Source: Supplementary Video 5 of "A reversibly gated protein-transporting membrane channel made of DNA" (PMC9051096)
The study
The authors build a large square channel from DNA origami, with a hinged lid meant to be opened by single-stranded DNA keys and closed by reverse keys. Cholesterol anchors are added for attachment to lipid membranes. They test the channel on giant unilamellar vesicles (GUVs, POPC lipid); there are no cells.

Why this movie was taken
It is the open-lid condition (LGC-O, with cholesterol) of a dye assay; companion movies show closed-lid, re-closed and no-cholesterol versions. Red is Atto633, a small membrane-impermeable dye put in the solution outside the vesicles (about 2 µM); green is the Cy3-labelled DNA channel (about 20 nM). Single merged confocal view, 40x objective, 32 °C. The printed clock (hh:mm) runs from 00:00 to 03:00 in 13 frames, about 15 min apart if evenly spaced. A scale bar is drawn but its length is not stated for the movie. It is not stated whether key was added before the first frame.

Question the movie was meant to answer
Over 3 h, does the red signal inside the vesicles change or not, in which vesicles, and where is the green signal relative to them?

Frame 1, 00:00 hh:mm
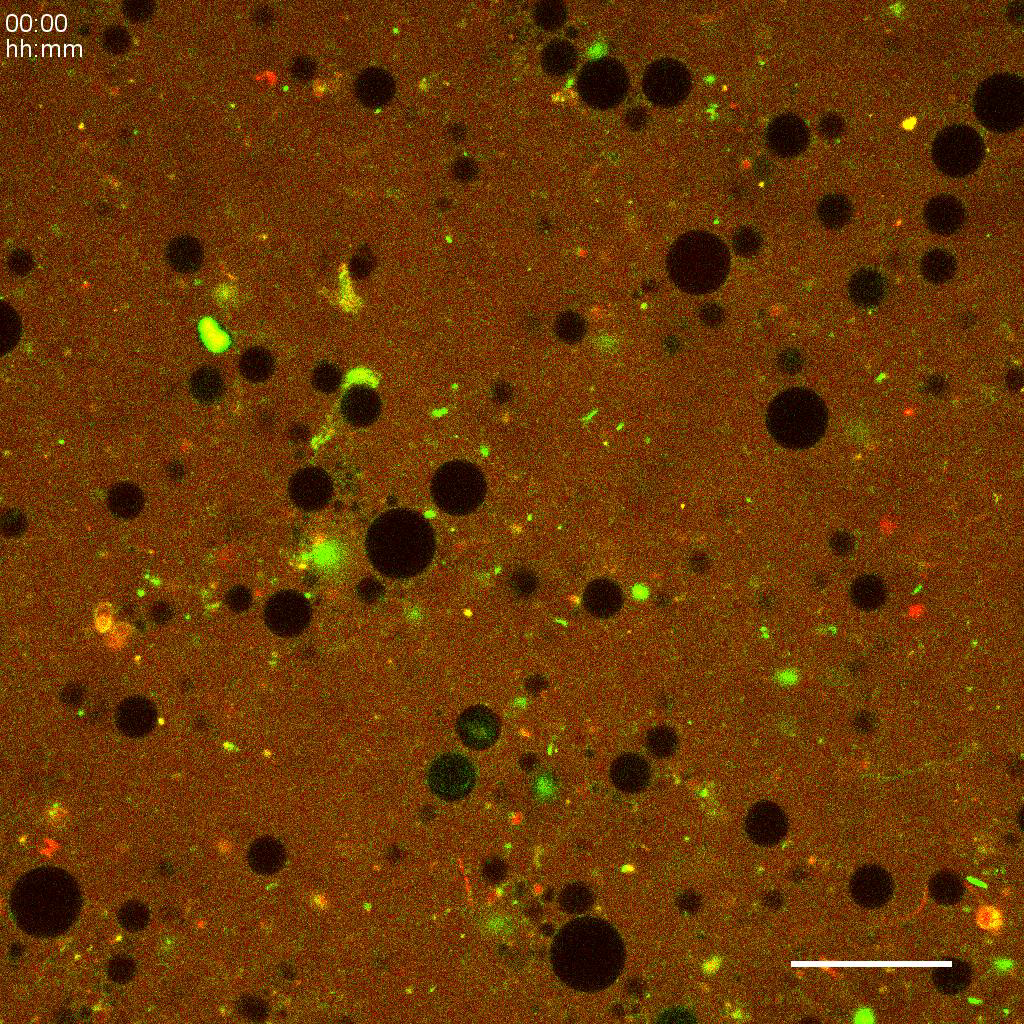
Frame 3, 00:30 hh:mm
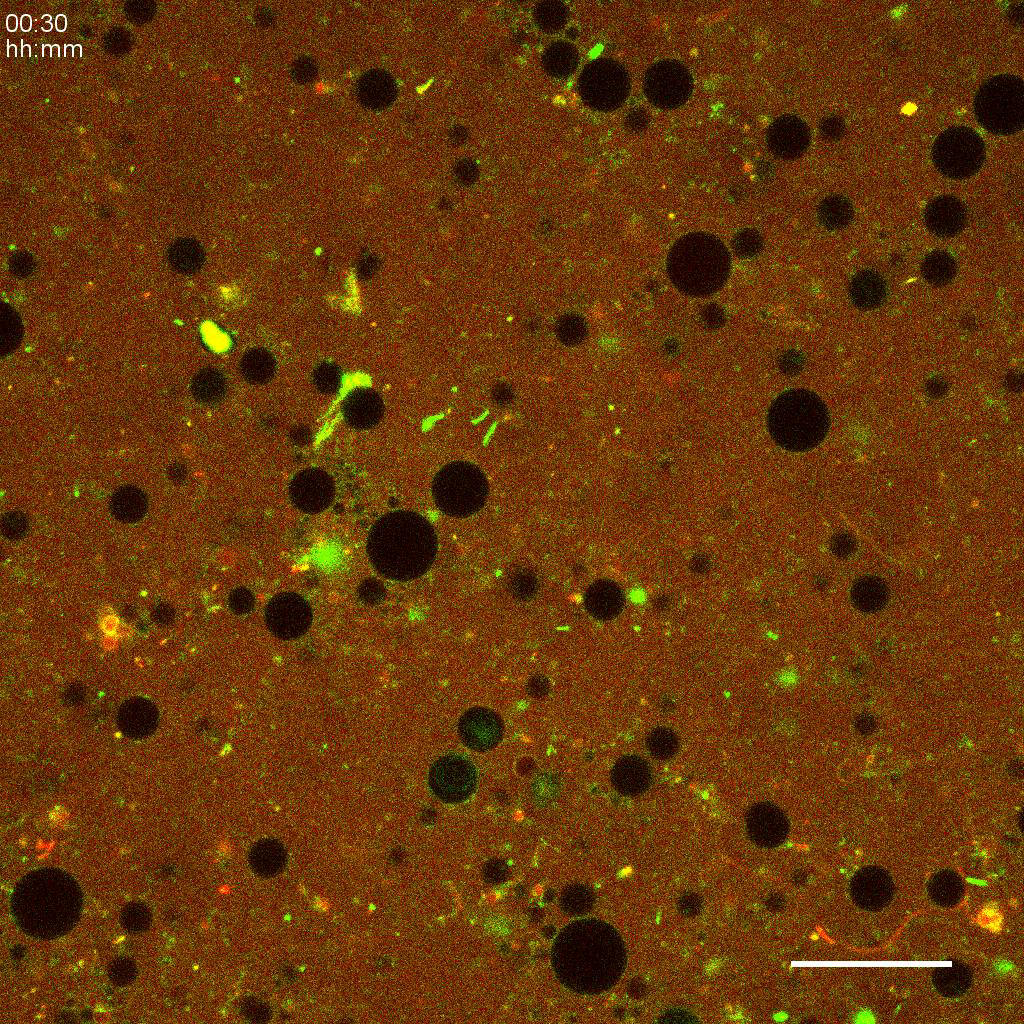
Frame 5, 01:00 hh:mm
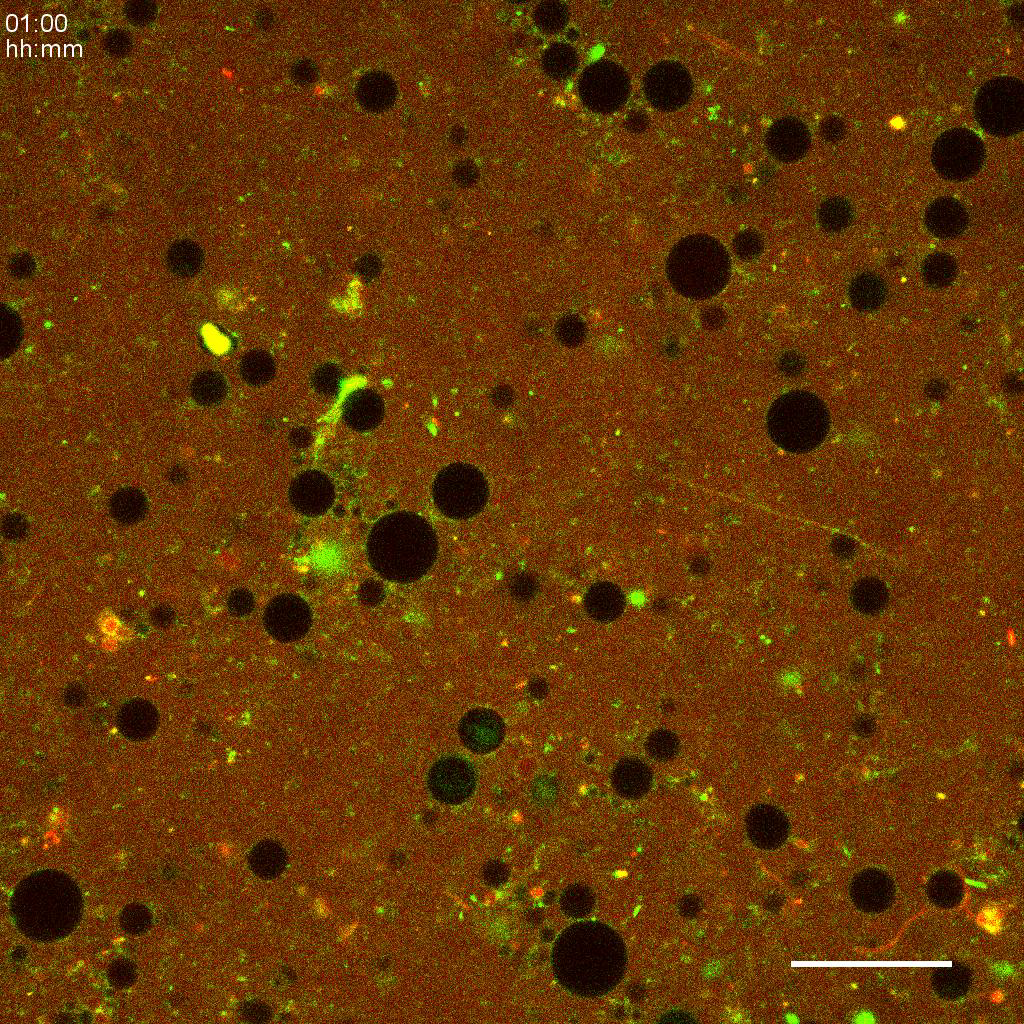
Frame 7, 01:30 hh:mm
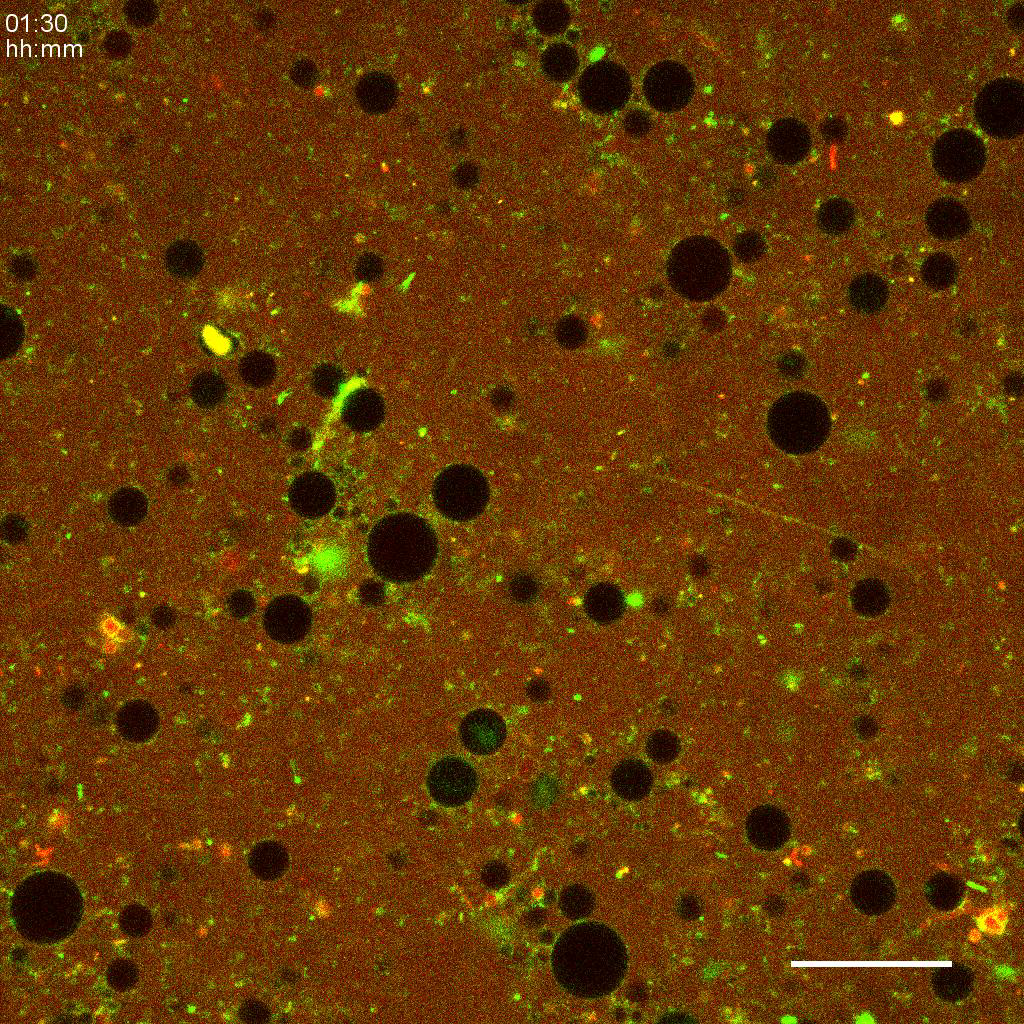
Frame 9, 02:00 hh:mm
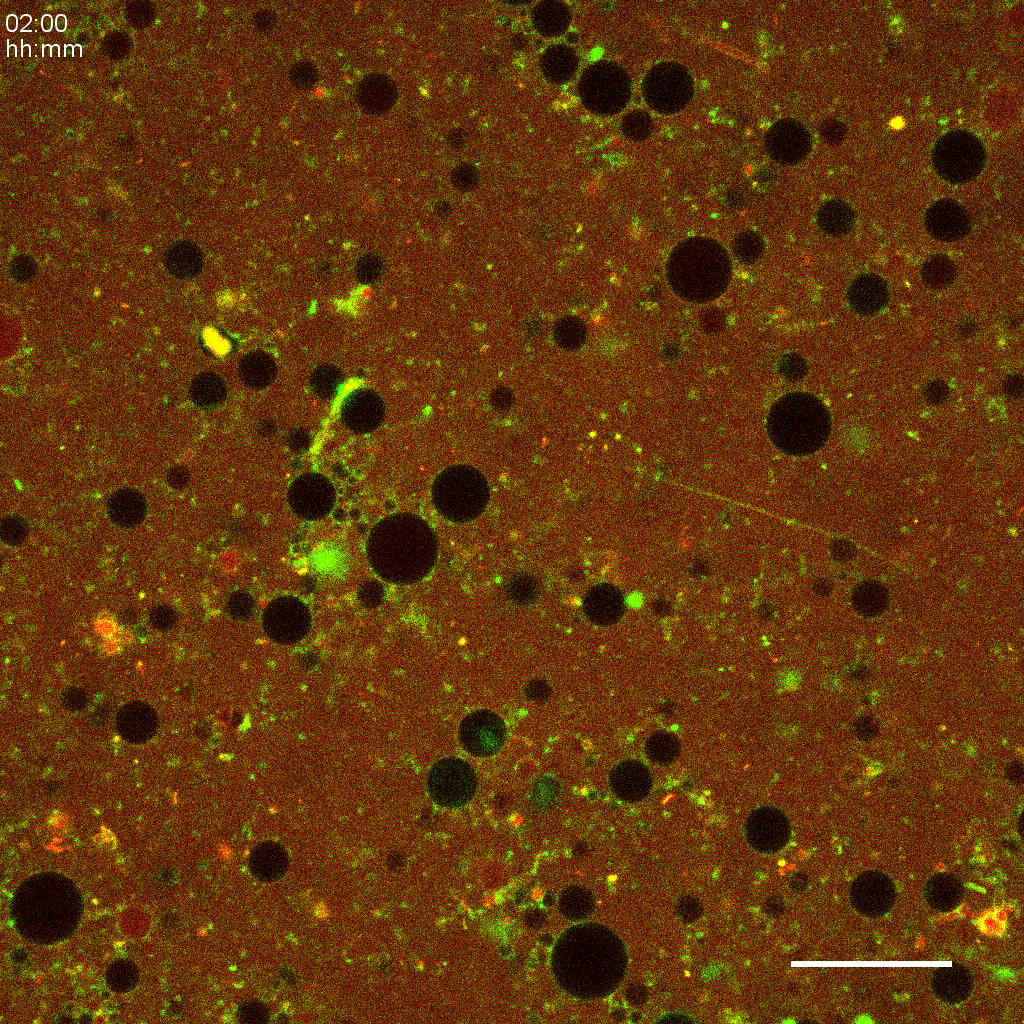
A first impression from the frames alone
Filling waits about 90 min, then vesicles open in a burst of independent, abrupt events. Seen: no large vesicle is clearly filled through 01:30. Then edge vesicles fill by 01:45 to 02:00, the central pair by 02:15 to 02:30, and others up to 03:00, most within one or two 15 min intervals. Established: single-step random insertion at constant rate would put the most events early, when most vesicles are still sealed. Inference: the rising hazard suggests a preparatory stage such as accumulation of channel on the bilayer, reorientation from lying flat to spanning, several channels acting together, or slow lid opening. Bilayer ageing or light damage would also give a delay.

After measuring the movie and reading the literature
Vesicles fill late and suddenly, as already plotted
In one movie of vesicles with an opened DNA channel, 15 of 53 filled with dye, none before about 100 minutes and 11 of the 15 within a single 15-minute step, and the paper's own supplement already plots a similar though shorter delay.

The tests that would name the cause of the delay (channel concentration, pre-incubation, dye alone, unlit fields) cannot be run on these files. What follows establishes the delay in one field, not its mechanism.

Of 53 vesicles that were dark at the start, 15 filled with red dye by three hours and none before 01:45. Among the 18 larger ones 10 filled. A constant chance per interval with the same yield would put about seven fillings in the first half, against none seen (P = 0.00025, if vesicles are independent, which I did not test). Eleven of the 15 went from dark to full with no intermediate frame. Drift, saturation and background changes are small and outlines persist, so this is permeation and not a display effect. But 38 of 53 never filled, one large vesicle crept before it jumped, another only crept, and several small ones stopped part-way.

With GFP, first fillings come earlier, at about 30-60 min, through both the opened channel (52 of 111) and the lidless one (31 of 115), with milder early deficits. Only about half of those fillings are within one interval. Closed channel gives 0 of 45. Re-closed channel gives 0 of 87 by the authors' rule, yet 32 of 100 vesicles there rose slowly, so some leak exists without proper opening.

Because a lidless channel also waits, lid opening cannot be the whole cause. I favour slow channel formation, binding then turning and puncture, at about 0.6, by inference. Lid opening takes one to two hours in bulk and may add to it, as may key timing, which I did not find, or membrane leak.

The paper already shows the phenomenon. Supplementary Fig. 31a plots percent filled against time for this condition, Fig. 5c does so for GFP, Supplementary Fig. 13 shows single vesicles waiting and then jumping, and the text calls reorientation rate-determining. Supplementary Figs 14 and 19-21 I know only by caption. Outside the paper, PMC5036142 reported adsorption, a lag, then perforation of giant vesicles, and PMC6906287 timed docking and reorientation separately.

Two residues remain. This field starts later than the average curve (0 of 18 large vesicles at 01:30 against about 26%, P = 0.004), though its yield over all 53 is 28%, below average. And large vesicles fill preferentially (7 of 9 against 1 of 20), in line with the area dependence of influx rate in PMC5036142. Neither makes the finding new. The claim that influx completes within an hour, made for the lidless channel, does not describe this movie, where 0 of 53 had filled at one hour.

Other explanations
1. Slow lid opening; about 0.35 as a contributor, 0.1 as sole cause. For: bulk FRET opening is about 80% complete at 1 h and levels off near 2 h. Against: lidless channels show a delay too, and lidless and opened curves overlap.
2. Protocol timing (late key, settling, temperature); about 0.25 for the extra length of this movie's lag. Mixing and a 10 min spin come before imaging, so clock zero is not mixing time. I did not find the key timing; untested.
3. Bilayer ageing, osmotic stress, light damage or lipid leak; about 0.15 as main cause. For: authors report bursting from osmotic imbalance after reverse key; slow creepers here and 32 of 100 slow risers in the re-closed movie. Against: 0 of 45 in the closed-channel movie over 3 h. Dye-only not tested and photodose unknown.
4. Several channels needed per vesicle; about 0.15. Predicts a rising hazard; not separable here from sequential steps.
5. Imaging artefact; below 0.03.
These are not exclusive.

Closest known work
Nearest: PMC9051096 (source, opened): delay, jump-like single traces, rising percentage curve and the reorientation account are already there. Left over: a hazard test on one field (0 of 15 fillings in the first half), preferential filling of large vesicles, and a longer lag here than the average curve.
PMC5036142 (opened): large DNA T pore on giant vesicles with Atto633; immediate adsorption, then 'a lag time after which the membrane was perforated'; influx rate correlates with surface area. Different pore, no lid.
PMC6906287 (opened): 9 nm origami pore; docking lag (about 1450 s) separated from reorientation on small vesicles; single-frame (10 min) filling of giant vesicles, slow filling treated as leak; insertion within 30 min. Different pore.
PMC5906680 (opened): fast tethering then insertion, on supported membranes; no influx timing.
PMC12415194 (not opened, search result only): all-or-none versus graded leakage by peptides.

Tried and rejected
Drift and saturation as causes: too small. Wholesale rupture: outlines persist in the vesicles I cropped. Local channel accumulation as trigger: ring measure does not separate filled from unfilled, but weak against bright background. Atto633 LGC-N as a lag control: focus changes after frame 1, 30 min frames, 9 usable vesicles. Independence of events: not tested.

